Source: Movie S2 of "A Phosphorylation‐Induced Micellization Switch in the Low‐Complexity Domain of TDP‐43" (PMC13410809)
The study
The authors purify the disordered C-terminal LCD of TDP-43 (residues 267–414), a protein found in inclusions in ALS and frontotemporal dementia. They compare how the unmodified, kinase-phosphorylated and phosphomimetic forms assemble in solution, using simulations, light scattering, electron microscopy and fluorescence imaging.

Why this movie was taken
It is one of a set filmed at different salt concentrations. There are no cells: the sample is unphosphorylated LCD (50 µM, no kinase, no ATP) in buffer with 300 mM NaCl; the salt value comes from the movie's legend and is not printed in the frames. A trace (10 nM, about 1 in 5000) carries the dye LD655, shown in false-colour red, so red reports where the protein is. The glass-bottom well was coated with Pluronic to limit sticking to the surface. Single-plane spinning-disk confocal images were taken at the chamber bottom, one panel, every 60 s for 60 min (61 frames); time 0 is the first acquired frame. Scale bar 50 µm.

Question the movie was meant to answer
How is the unphosphorylated protein distributed at this salt concentration, and does that distribution change over an hour?

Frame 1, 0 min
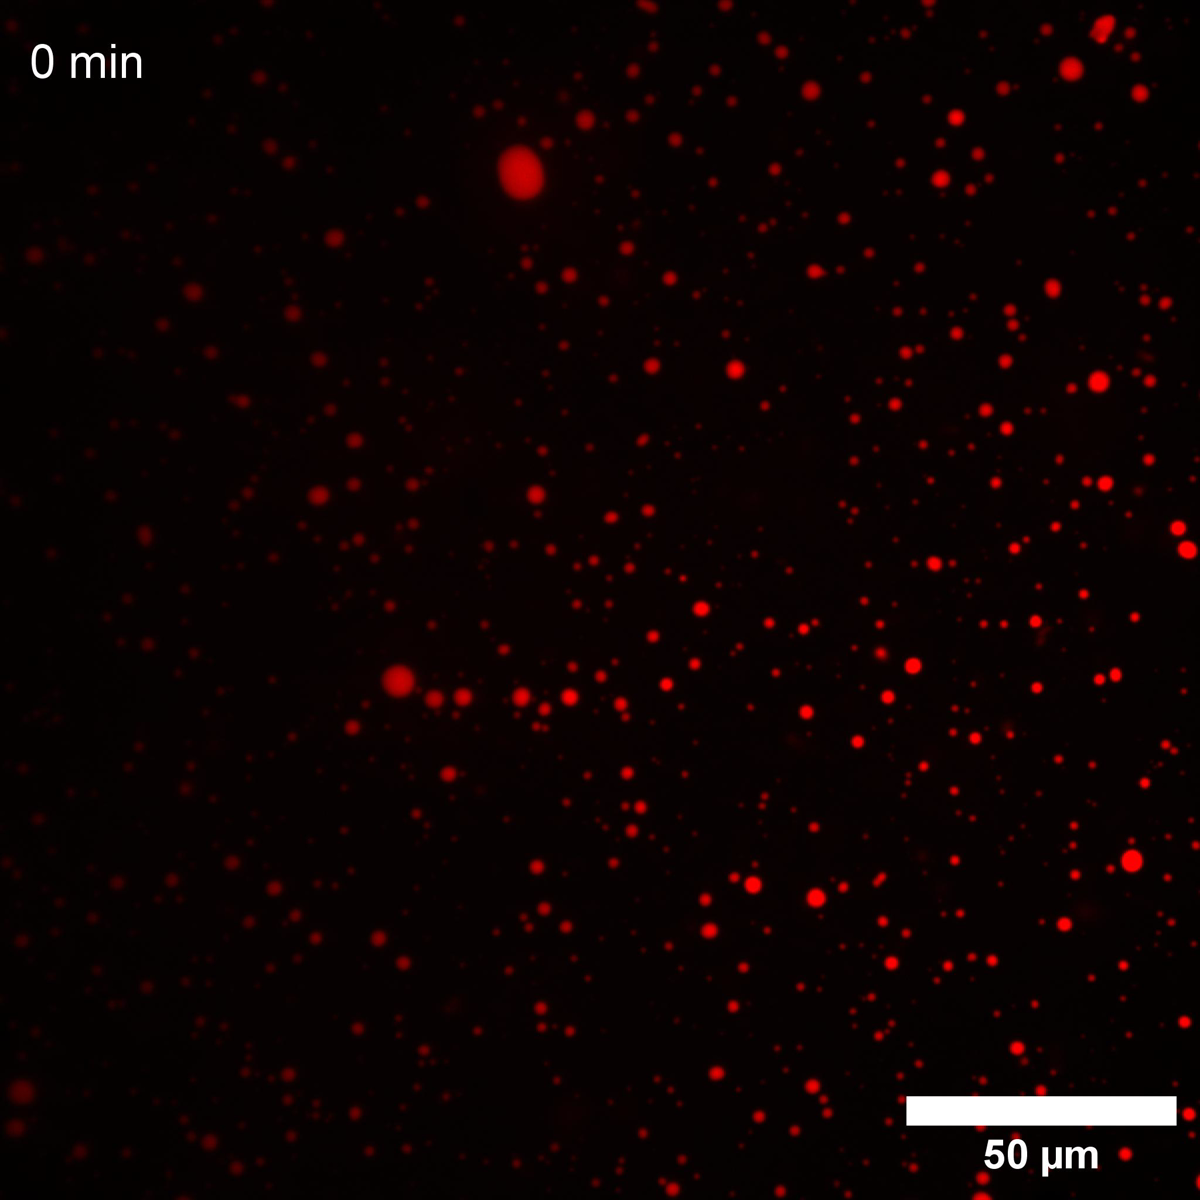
The TDP-43 LCD has already condensed into protein-rich droplets surrounded by a depleted solution. LD655-labelled protein is concentrated in hundreds of separate round bodies, most about 1–3 µm across, with a single large oval near 9 µm and the next largest near 6 µm, while the space between them is almost dark. Assembly therefore began before the first acquired frame.

This disordered, glycine-rich domain carries few charges, with a net positive charge. In other work its chains cohere mainly through hydrophobic and aromatic contacts and a short helical segment, and salt promotes demixing steadily while weakening the repulsion between chains (PMC10996529). At 300 mM NaCl that screening probably favours condensation here. With no kinase or ATP, this is the unmodified state against which phosphorylated LCD can be compared.

The round outlines suggest surface tension acting on a fluid, but one frame cannot show fluidity. A few touching pairs and elongated bodies could be droplets caught fusing, or ones that stuck together without relaxing. The wide size range fits growth by coalescence and settling onto the chamber bottom. The dimmer, blurrier droplets on one side probably reflect uneven focus or illumination, not less protein.

The coming hour tests whether the droplets fuse, ripen, settle and spread, or stall and harden into irregular aggregates.

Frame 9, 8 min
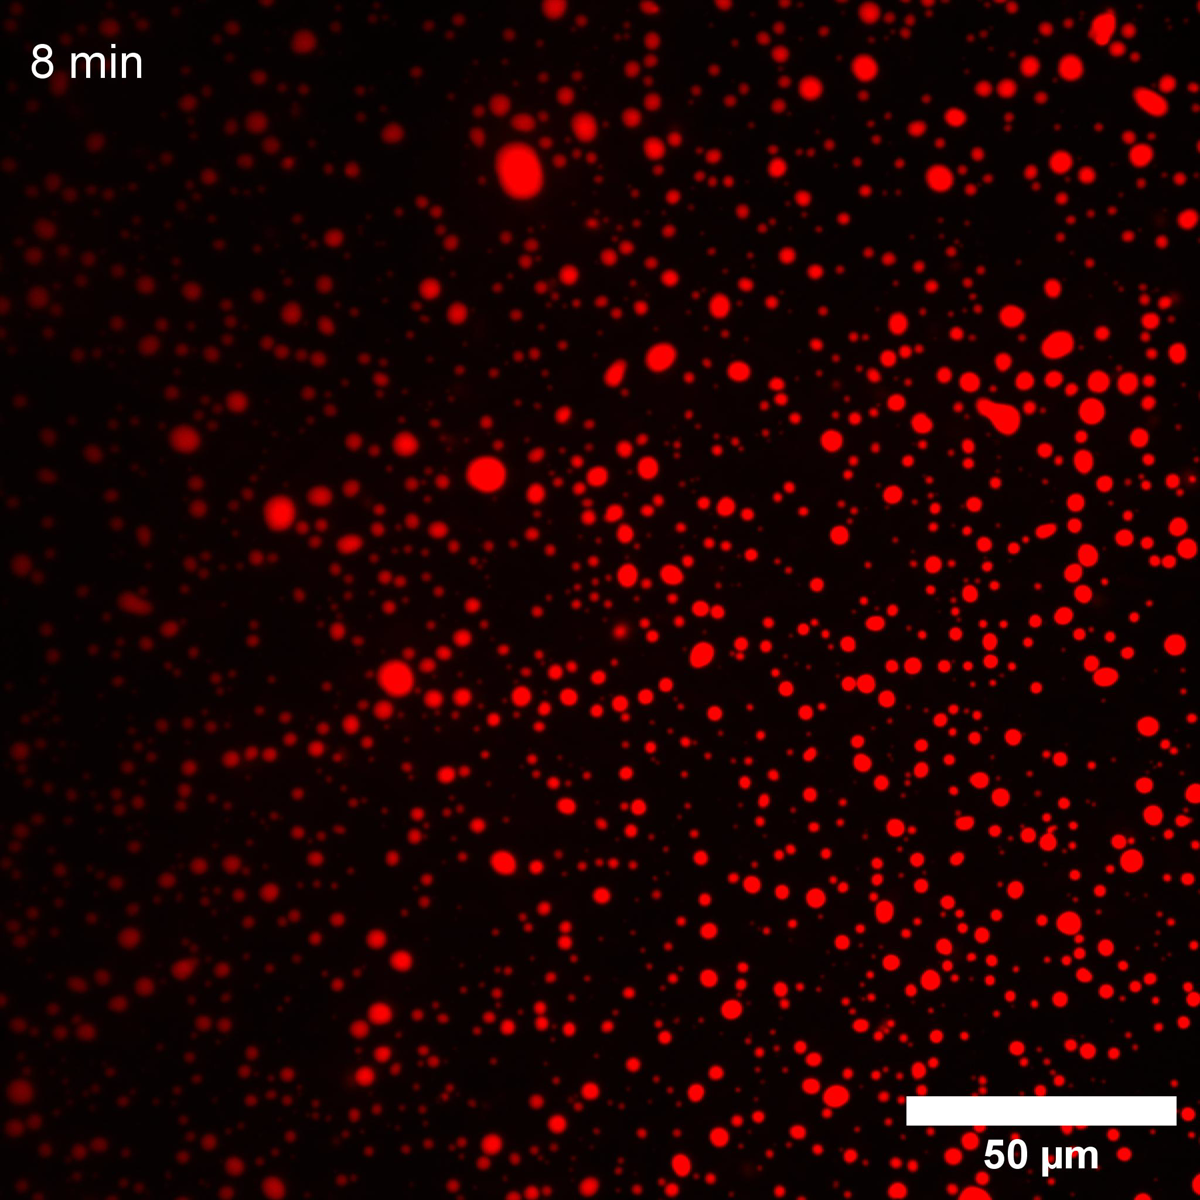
Condensed LCD is raining onto the chamber bottom, and neighbouring droplets there have begun to fuse. In the in-focus part, droplets more than triple in number and their share of the floor rises from about 2% to 10%. About 30 a minute appear in open gaps there, typically already about 2 µm wide and occasionally near 5 µm. That points to dense droplets sedimenting from the solution above more than to new nucleation at the surface, though slow growth of small ones may add to it. Many early droplets, including the row beside a large one, keep their positions and nearly their size, so ripening looks minor so far.

The condensate can flow: a touching pair merged into one oval between 3 and 4 min, and by 8 min a large droplet has joined a smaller neighbour into a teardrop. But that oval, and the largest body, have not rounded up, so relaxation is slow, probably from high viscosity or pinning to the glass despite the Pluronic. LD655 also brightens within settled droplets, even some that keep their width, which could be focus drift, thickening or continued protein uptake.

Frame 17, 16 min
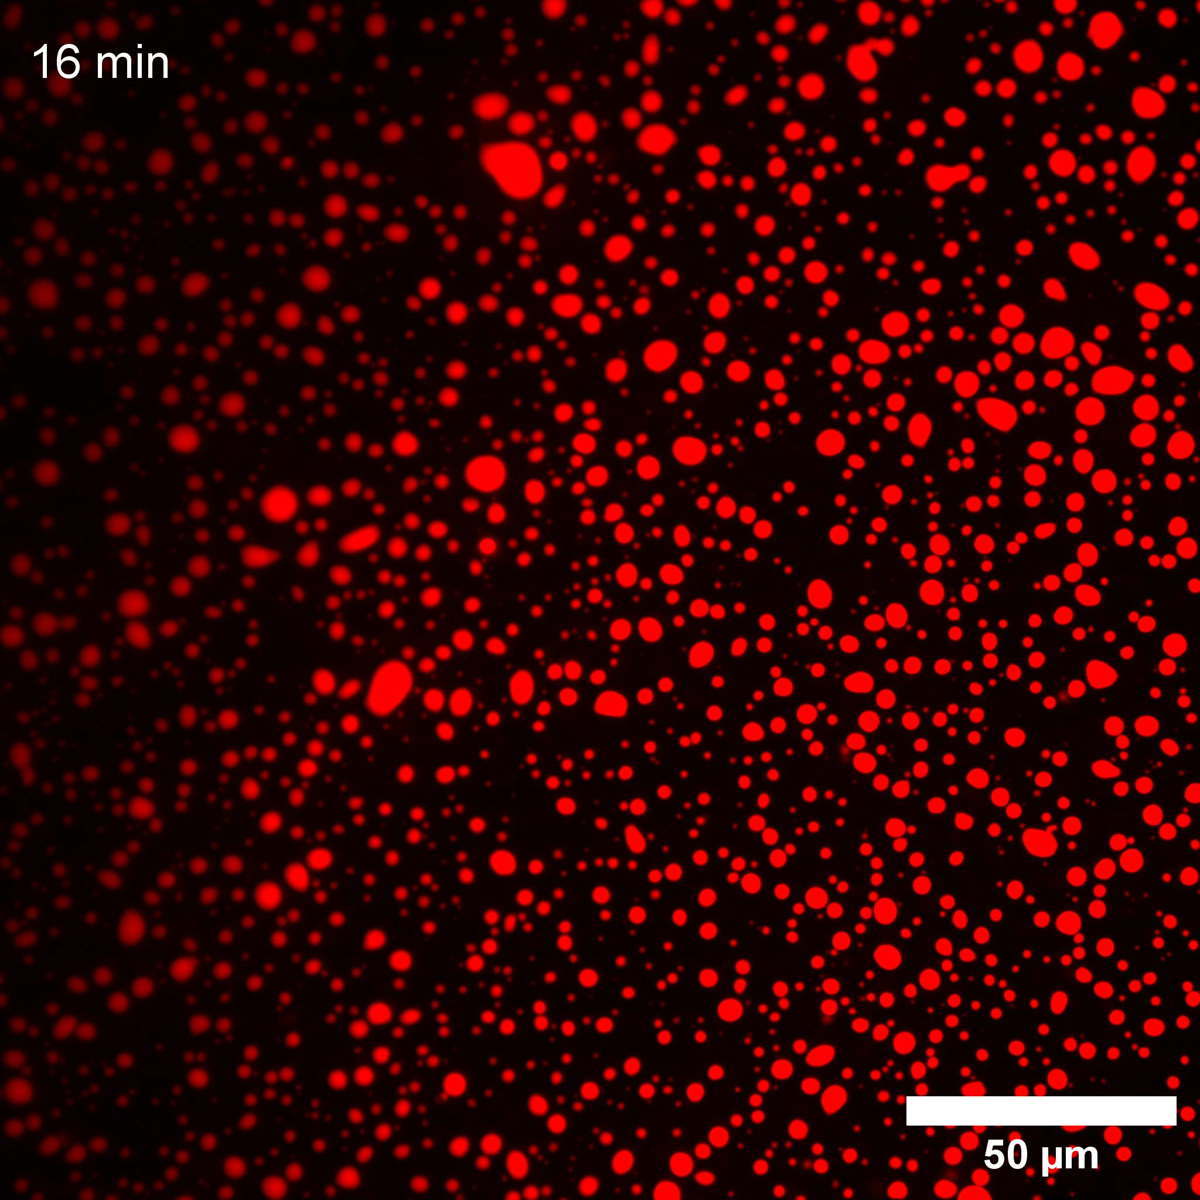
Condensed LCD is still settling onto the chamber floor, and crowding there now makes fusion a major route to larger droplets. New droplets keep appearing in gaps already micrometres wide, and brief, blurred LD655 spots are probably droplets still suspended above the focal plane. Where neighbours touch, they merge: two side-by-side droplets become one oval by 11 min, and the large droplets gain angular or elongated outlines as neighbours join them.

Fusion starts quickly but does not finish. The earlier teardrop filled its neck within a minute, yet its oval has barely rounded in the seven minutes since. A uniformly viscous liquid should keep relaxing, so this stall favours contact lines pinned to the glass, though partial gelation is also possible. Material flows between droplets, but their footprints stay put.

Isolated droplets hold nearly constant size, and small ones survive beside large ones, so ripening still looks minor compared with settling and coalescence.

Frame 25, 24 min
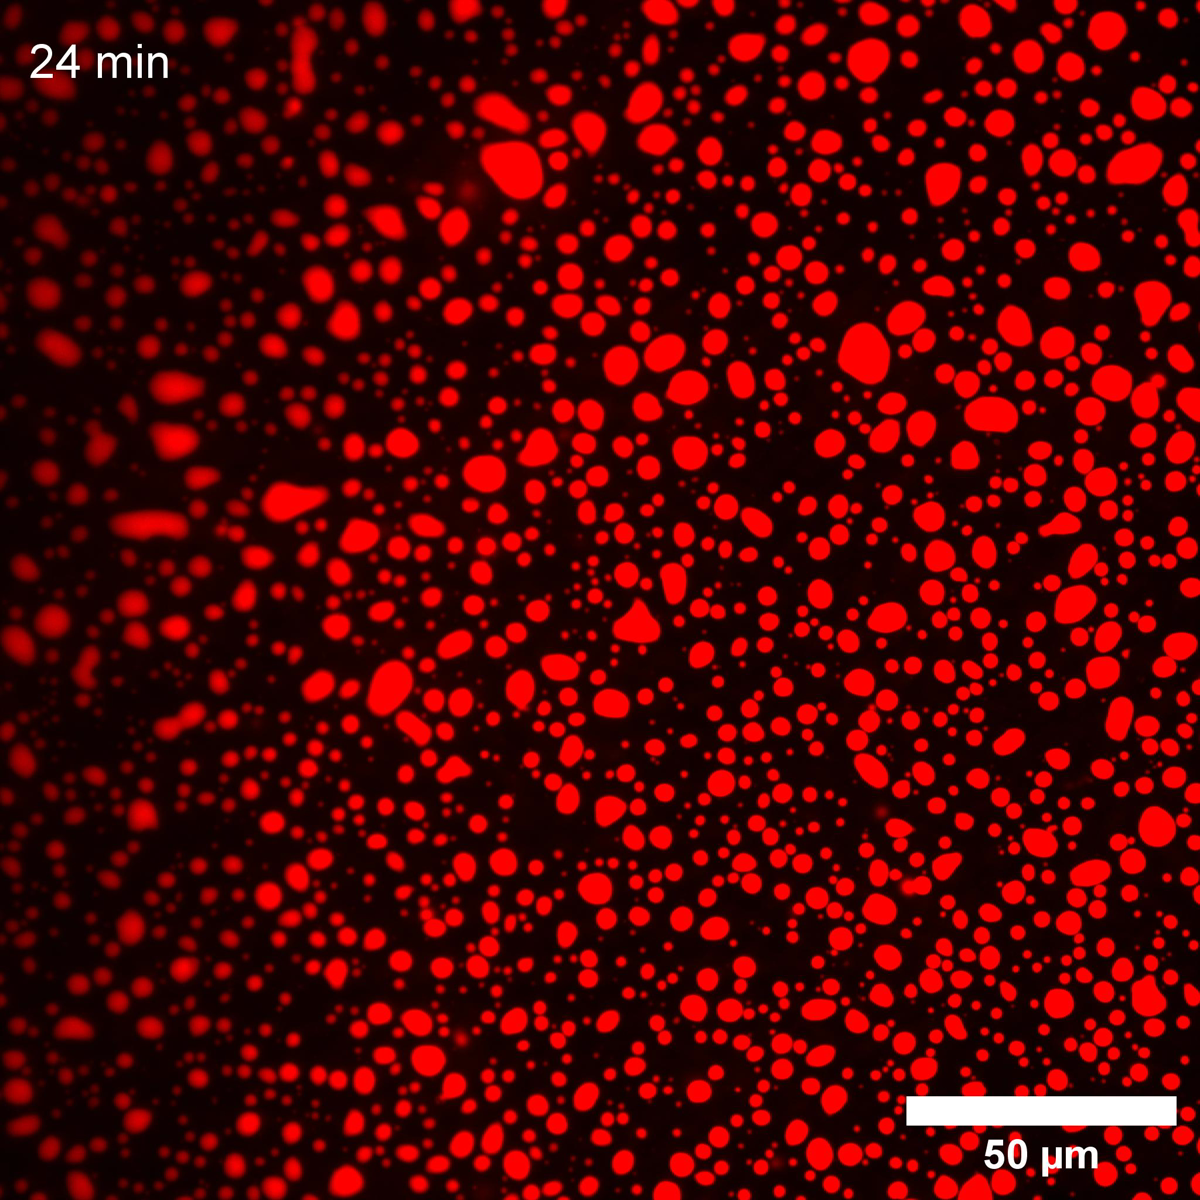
Droplets settling from above are now probably bridging pinned neighbours on the chamber floor, so condensed LCD is coarsening by coalescence. Blurred LD655 spots still appear over the surface. A large droplet gathered its neighbours by 19 min, gained a tail at 21 min, and absorbed it into a smooth body about 12 by 9 µm by 23 min. Elsewhere, a pair fused into an oval at 19 min; a third droplet arrived against its side at 21 min, stayed separate for about three minutes, then joined to make a flat-based triangle at 24 min. Contact is therefore not always followed by immediate fusion.

My earlier claim that footprints stay put was too strong: the two bodies with protruding lobes at 16 min have pulled them in, so at least some contact edges move. The old teardrop-derived oval grew as well, taking in material around 20–21 min and becoming a broader flat-sided body, so its present elongation no longer measures the earlier fusion. It still has not rounded in the minutes since, so pinning probably varies from place to place. This condensate therefore still flows at 24 min, arguing against wholesale hardening, though local gelation remains possible. Many isolated droplets barely change, and small ones persist beside large ones, leaving ripening minor.

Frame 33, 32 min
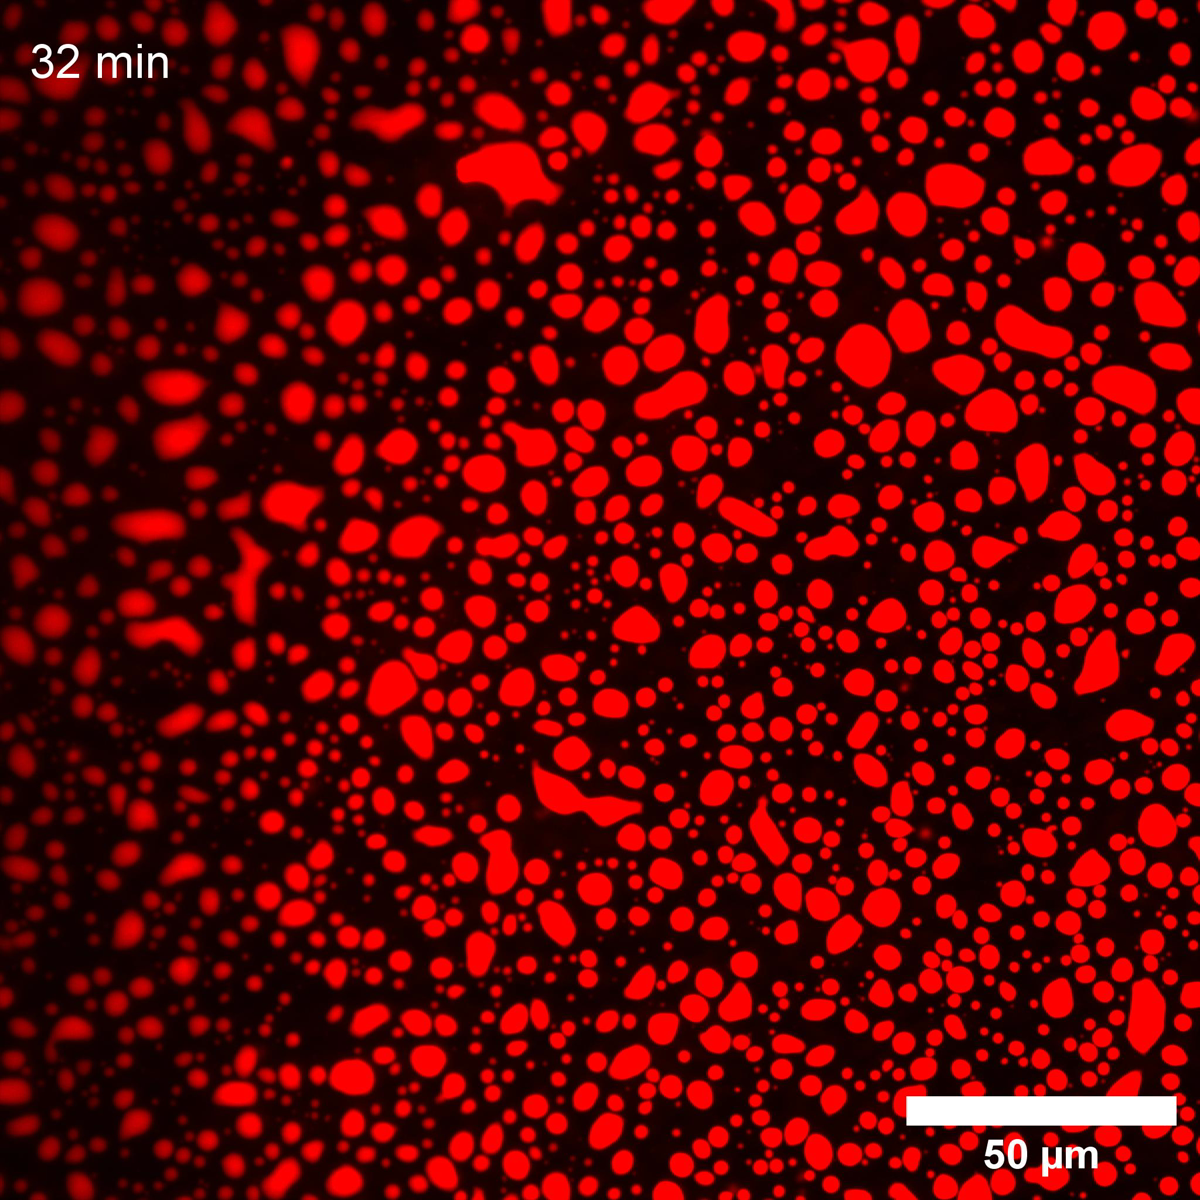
Fusion among condensed LCD droplets on the chamber floor is now outpacing both new arrivals and rounding. In the in-focus part, separate bodies begin to fall in number, from about 800 to 710 since 24 min, even as their share of the floor rises from about 30% to 38%. Compact droplets increasingly give way to elongated and lobed bodies. Blurred LD655 spots still appear, so settling probably keeps bridging neighbours. The largest oval droplet had joined adjacent material by 26 min and is now an angular body nearly 20 µm across. A similarly long, curved body formed elsewhere on the floor at about the same time and still has concave edges at 32 min.

The protein still flows at short range: a pair joined by a narrow neck at 25 min is a smooth oblong by 27 min, the largest round droplet absorbs a small tail over the same interval, and the triangle seen at 24 min has blunted its corners. The oblong then hardly shortens over five minutes. Fast neck filling followed by stalled rounding again fits patchy contact-line pinning better than uniform hardening, although rising viscosity or local gelation could contribute. Small droplets persist beside large ones, so coalescence remains the main visible coarsening route.

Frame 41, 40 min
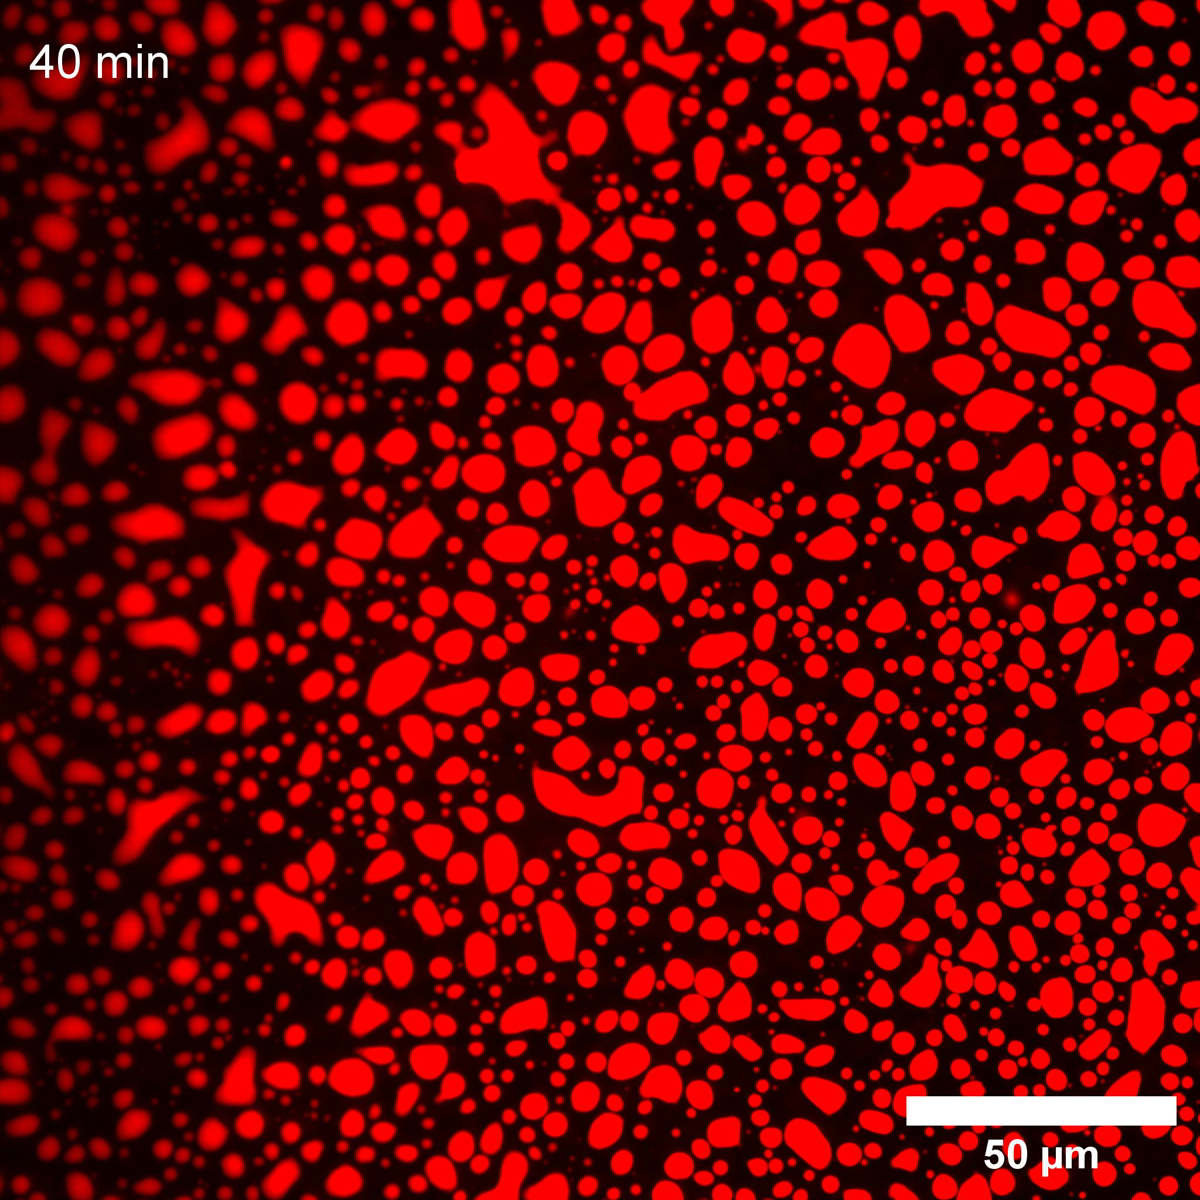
Coalescence is linking condensed LCD into larger connected bodies on the chamber floor, and the biggest bodies grow fastest because their long edges meet more neighbours. The angular body gains an upper lobe and then, by 39 min, a lower tail, and now spans over 30 µm. Two large droplets become one peanut-shaped body by 35 min, and the long curved body takes in material at one end to form a U by 39 min. Blurred LD655 spots indicate that settling still feeds some of these contacts.

The protein still flows: two separate droplets at 37 min are a short, blunt oblong by 39 min, and several older bodies fill in their concave sides while their ends stay put. Added material may help, but this fits surface tension smoothing bodies held at pinned ends. Other bodies, including the old triangle, hardly change, so local gelation remains possible. Small droplets survive inside the bays of the largest bodies, so ripening is still minor.

